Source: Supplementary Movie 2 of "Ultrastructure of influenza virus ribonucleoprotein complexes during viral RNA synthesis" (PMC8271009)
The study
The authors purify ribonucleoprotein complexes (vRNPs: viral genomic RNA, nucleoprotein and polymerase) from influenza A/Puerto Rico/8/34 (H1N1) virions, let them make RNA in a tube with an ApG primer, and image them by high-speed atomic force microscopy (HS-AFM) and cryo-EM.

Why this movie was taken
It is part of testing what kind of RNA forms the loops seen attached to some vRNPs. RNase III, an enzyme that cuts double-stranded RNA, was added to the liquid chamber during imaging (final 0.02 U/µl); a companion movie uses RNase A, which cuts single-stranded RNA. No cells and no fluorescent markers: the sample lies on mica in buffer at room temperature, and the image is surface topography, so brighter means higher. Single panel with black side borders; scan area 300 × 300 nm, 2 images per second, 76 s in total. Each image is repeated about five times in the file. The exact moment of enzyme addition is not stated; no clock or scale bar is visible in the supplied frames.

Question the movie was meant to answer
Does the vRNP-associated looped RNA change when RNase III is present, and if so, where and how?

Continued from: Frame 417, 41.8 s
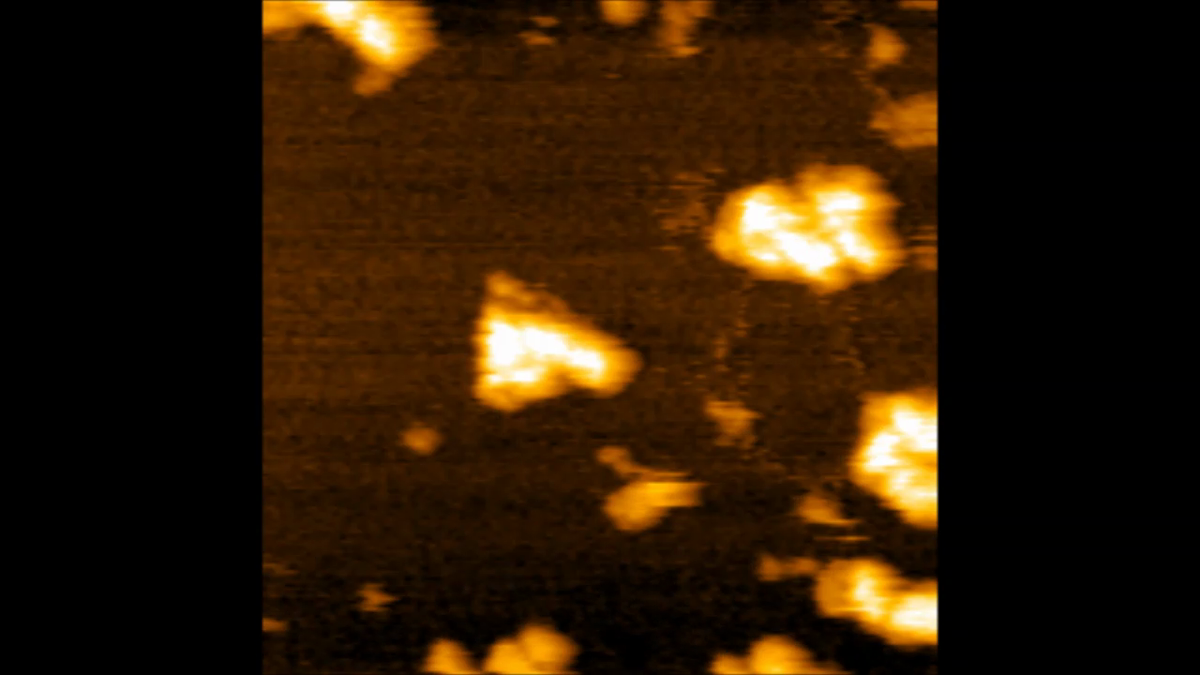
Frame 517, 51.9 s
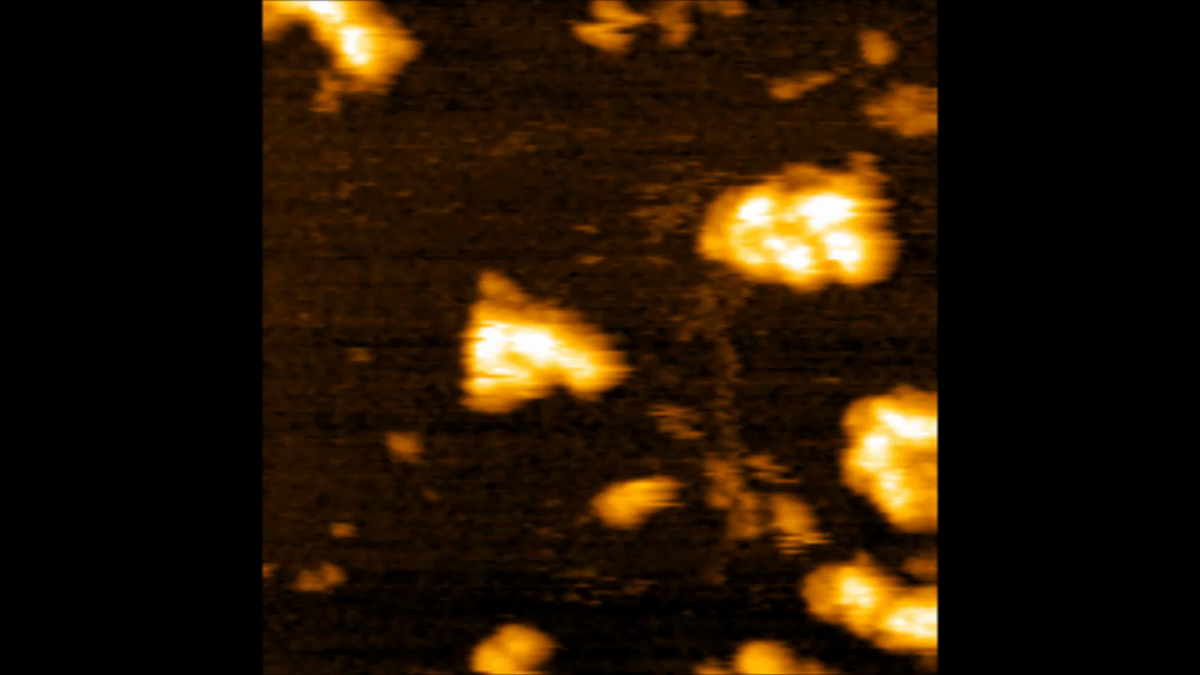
The looped RNA breaks open, the first lasting loss of its continuity. At 45.7 s it is still closed: the left arm runs down to two protein-sized particles, and the far bend continues from them to the neighbouring vRNP, where the right arm also arrives. In the next image, at 46.2 s, the left arm ends about 45 nm from the parent complex, just short of where the upper particle sat; both particles have moved off and the far bend can no longer be traced. By 47.2 s the right arm has let go of the neighbour, and at 47.7 s it is a strand of about 145 nm with a free end reaching past the left arm's stub. Stub and strand together, about 190 nm, account for most of the loop's former outline, so one cut in the left arm explains the change. An intact loop folded flat would reach only about half its outline, roughly 115 nm.

RNase III is the likely cause, which would make the RNA double-stranded at that place. In other work, RNA loops made by influenza vRNPs are double-stranded, and RNase III cut a loop on a vRNP from infected cells between one second and the next (PMC12548412). Neither particle can be identified as the enzyme. Breakage by the scanning tip is possible, though the loop had survived 45 s of scanning.

The freed strand swings across the stub at 48.2 s and lies along it by 51.9 s, so the two look like one dotted trace. Protein-sized particles gather on its lower part from 48.6 s; the lowest right vRNP's thin end is gone by 51.9 s, so some may be nucleoprotein shed there.

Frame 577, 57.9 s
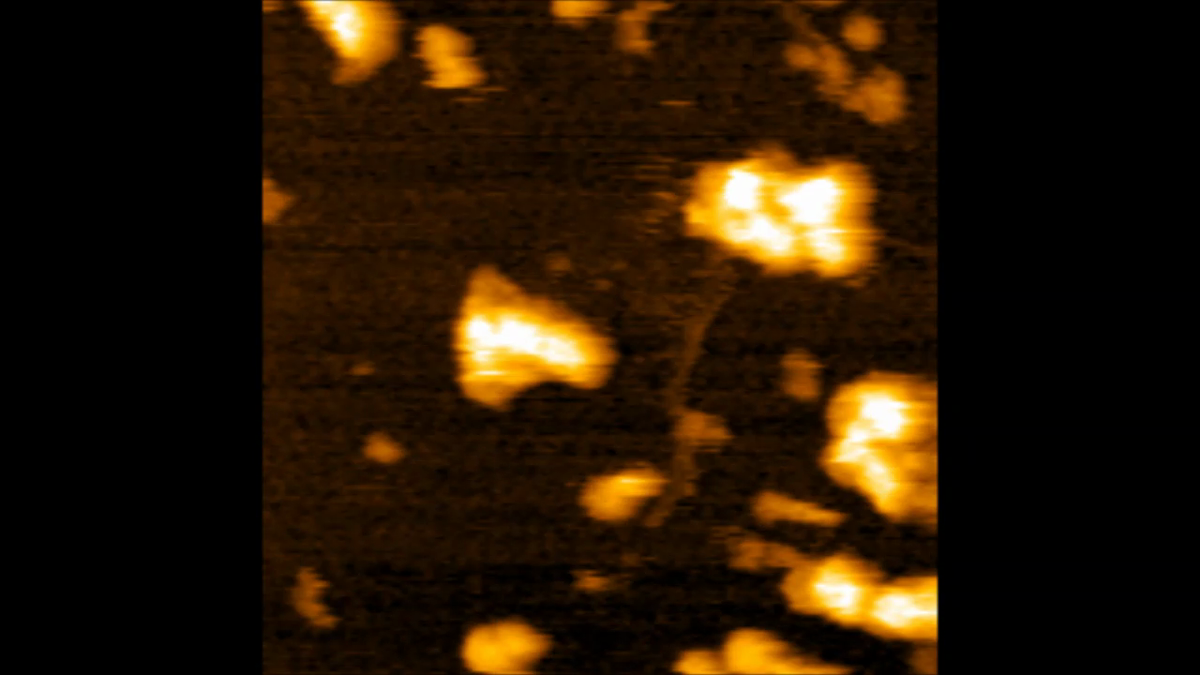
The opened RNA keeps its two unequal arms, as expected after a single cut in the left one, and loses little or nothing more in this interval. At 52.7 s and again at 53.7–54.2 s the arms leave the parent complex separately: the right one is a strand of about 140 nm ending freely, while the left is a faint stub of about 40 nm. The stub's repeated end at the same length favours a real end over a strand blurred by motion. From about 55 s the long strand swings over beside the stub, so near the complex they look like one thicker trace that forks at 56–57 s. Beyond the stub only the long strand continues, still some 120–140 nm. This side-by-side position does not show base pairing between the arms; if each is double-stranded RNA, they would simply be two stiff strands meeting on mica.

One protein-sized particle stays on the long strand from about 53.7 s, some 80 nm from the complex, with RNA visible beyond it at 57.9 s. It could be RNase III on its substrate or nucleoprotein holding bare RNA; so far it has caused no visible cut. The other particles disperse, and from 54.9 s similar material rejoins the lowest right vRNP's end, suggesting reversible association of protein or loose nucleoprotein-RNA.

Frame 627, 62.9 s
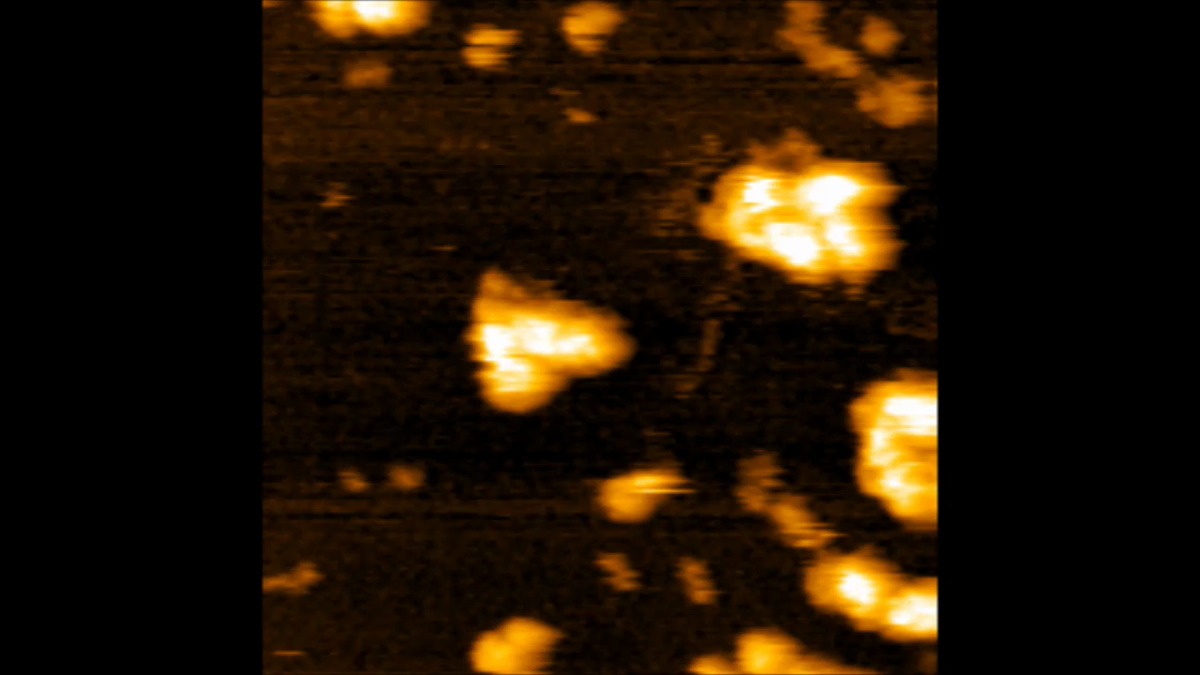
The freed RNA strand is shortened, probably by a second RNase III cut. At 58.7 s it still passes the protein-sized particle and reaches about 140 nm. In the next image, at 59.2 s, it ends at the particle, about 80 nm from the parent complex, and the stretch beyond has gone. By 60.2 s the particle has left, and two dotted traces reach only about 60 nm. At 60.7 s the two arms stand apart again, each about 45 nm long. Since the loop opened, the traceable RNA has therefore fallen from about 190 nm to about 90–100 nm.

The loss starts at the particle, as it would if the particle were the enzyme, or if it held the strand steady and the RNA beyond it moved too fast to image once let go. Double-stranded pieces cut off by RNase III would probably drift away on mica or into the buffer, which fits the absence of an identifiable fragment. At 62.9 s only the left arm is clear, about 50–60 nm long, while the right is a faint trace, so how much is lost for good depends on whether the far part returns. That the arms separate shows they were lying side by side rather than stably paired.

A thin strand, probably other bare RNA, curls out from the complex's right end around 57–60 s. The vRNP bodies stay compact, so RNA covered by nucleoprotein is not visibly attacked.

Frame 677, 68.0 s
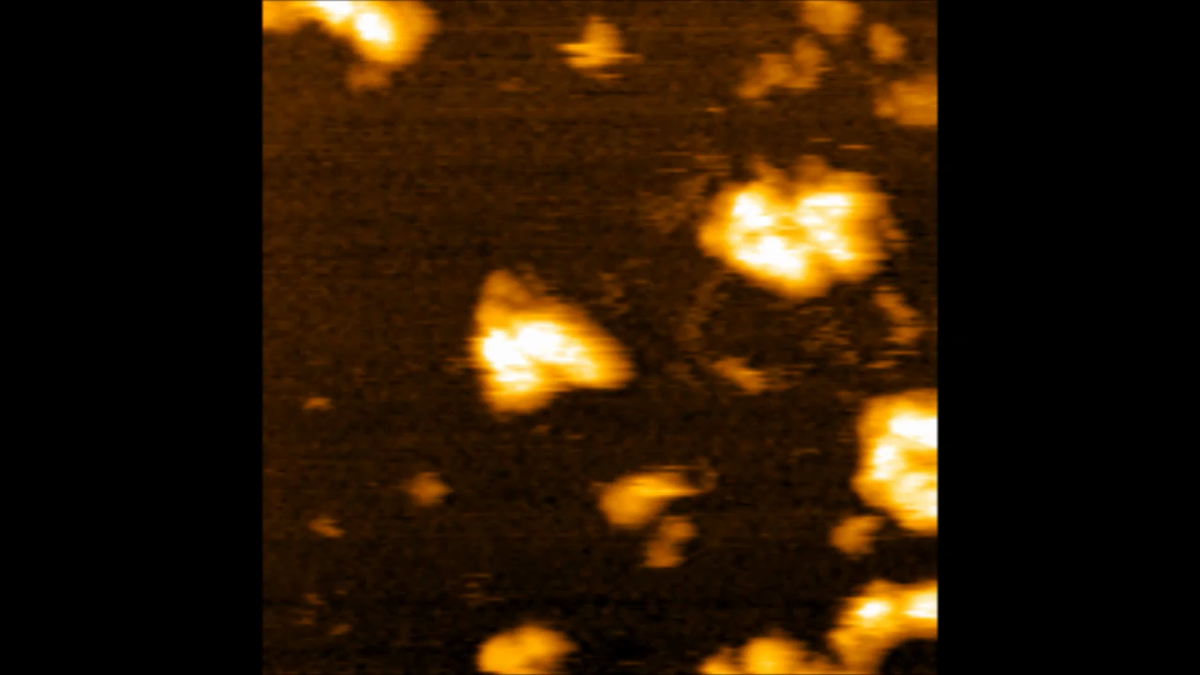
The two RNA arms become steady again but do not regain their length, so the shortening at about 59–61 s was not only motion. Both arms leave the parent complex at 63.7 s. At 64.2–64.7 s the right arm runs straight to the neighbouring vRNP, renewing the contact lost at about 47 s, but only some 50 nm of it is visible and it no longer emerges on the neighbour's far side. The left arm, dotted at first, forms a clear curve about 45–50 nm long by 66–67 s, the same length as the stub left when the loop opened. The far bend is absent. Some of the right arm could still lie hidden against the neighbour, but the part that closed the loop is missing.

A protein-sized particle from the chain beside the lowest right vRNP appears to move in steps of 10–25 nm to the loop and sits at the left arm's end from about 66 s; by 68.0 s only a few faint dots lie beyond it. RNase III can bind double-stranded RNA without cutting it when catalysis is blocked (PMC6121014), so it could rest on a cut end, but its starting place makes shed nucleoprotein at least as likely. A companion moves to the neighbouring vRNP instead. Two short, anchored stubs are what cutting of a double-stranded loop would leave.

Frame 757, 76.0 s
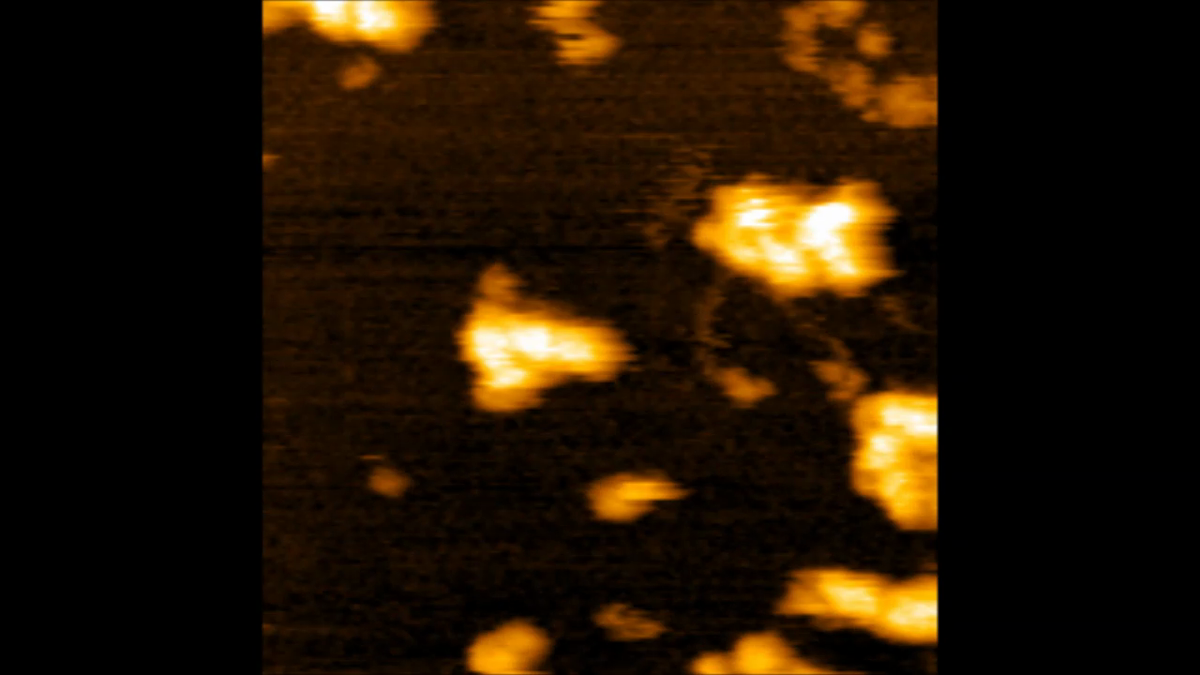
The looped RNA ends the movie as two short arms on the parent vRNP, with its far part gone, as expected if RNase III has cut a double-stranded loop. The left arm keeps about 45–50 nm up to its protein-sized particle. That particle has now stayed about 10 s, the longest continuous contact so far, and swings with the arm, which favours real binding. The right arm runs about 50 nm to the neighbouring vRNP at 70.7 s and again, partly dotted, afterwards. The far bend does not return in any image here, although the arms on either side are imaged well, so rapid motion alone is an unlikely reason for its absence.

A second particle leaves the small compact complex and appears to move in steps to the neighbour by 74.7 s; at 76.0 s a similar one sits on the right arm. This looks like protein sampling RNA, enzyme or nucleoprotein. The arms do not shorten further, perhaps because short RNA beside the polymerase and nucleoprotein, or under a bound particle, is harder to reach. A dotted strand near the upper-left vRNP at 69.3 s, probably bare RNA, is gone by 70.7 s, and another thin strand runs from the parent complex's right end toward the neighbour from about 74 s.

Overall, the RNA was lost from the exposed loop while the vRNP bodies stayed compact, which fits nuclease attack on bare, double-stranded RNA.

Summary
An influenza vRNP keeps its genomic RNA compact by coating it with nucleoprotein, while the polymerase copies it. Here one compact, non-helical vRNP carries a low, thin loop of RNA bare of nucleoprotein. From 0 to 45.7 s the loop moves on mica, blurs and recovers, but stays whole: its far bend keeps returning, closing the outline by way of a neighbouring vRNP. At 46.2 s it opens. The left arm now ends about 45 nm from the complex, where a protein-sized particle had been sitting, and by 47.7 s the rest swings free as a strand of about 145 nm attached by the right arm. The strand sometimes lies along the left stub and looks like a folded loop. Between 58.7 and 59.2 s it loses the stretch beyond another particle, and by 60.7 s two arms of about 45 nm remain. They persist to 76.0 s with a particle at the left end, and the far bend never returns. The vRNP bodies flex but stay compact.

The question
Yes: the looped RNA changes with RNase III in the chamber, probably by cutting in at least two steps. The first opens the left arm (45.7 to 46.2 s); the second shortens the freed strand (58.7 to about 60.7 s). Traceable RNA falls from about 200 nm of outline to about 100 nm, while the parts next to the vRNP survive. This fits mainly double-stranded RNA, perhaps new RNA still paired with template that has lost its nucleoprotein. Other work agrees: vRNPs make looped double-stranded RNA in a tube, and RNase III cuts such a loop on a vRNP from infected cells within about a second (PMC12548412). In companion movies, anti-dsRNA antibodies densely decorate a loop, and with RNase A the open loop is replaced near 20 s by long strands that remain visible to 120 s. Limits: the addition time is unknown, this is one loop, and a tip-induced break or RNA hidden against the neighbour cannot be fully excluded.

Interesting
1. The loop survives 45 s and then opens between two images 0.5 s apart. The wait may be enzyme arrival, and the cut itself fast (good confidence in the opening, moderate in the enzyme as cause). Repeating with a recorded addition time, and with no enzyme under the same scanning force, would test this.

2. Both losses happen where a protein-sized particle sat on the RNA, yet earlier contacts of several seconds left it whole, and a last particle stays on a cut end for about 10 s. These may be RNase III, or nucleoprotein that only holds the strand (low confidence). RNase III mutants that bind double-stranded RNA but cannot cut it (PMC6121014), or added purified nucleoprotein, could separate these.

3. Above the looped vRNP, a thin strand appears at 28.1 s beside particles; particles line up there at 57.9 s and form a curved chain by 76.0 s. Nucleoprotein may be gathering on free RNA, an early step of packaging, though chance clustering on mica is equally possible (low confidence). Nucleoprotein titration with defined RNA could test this.

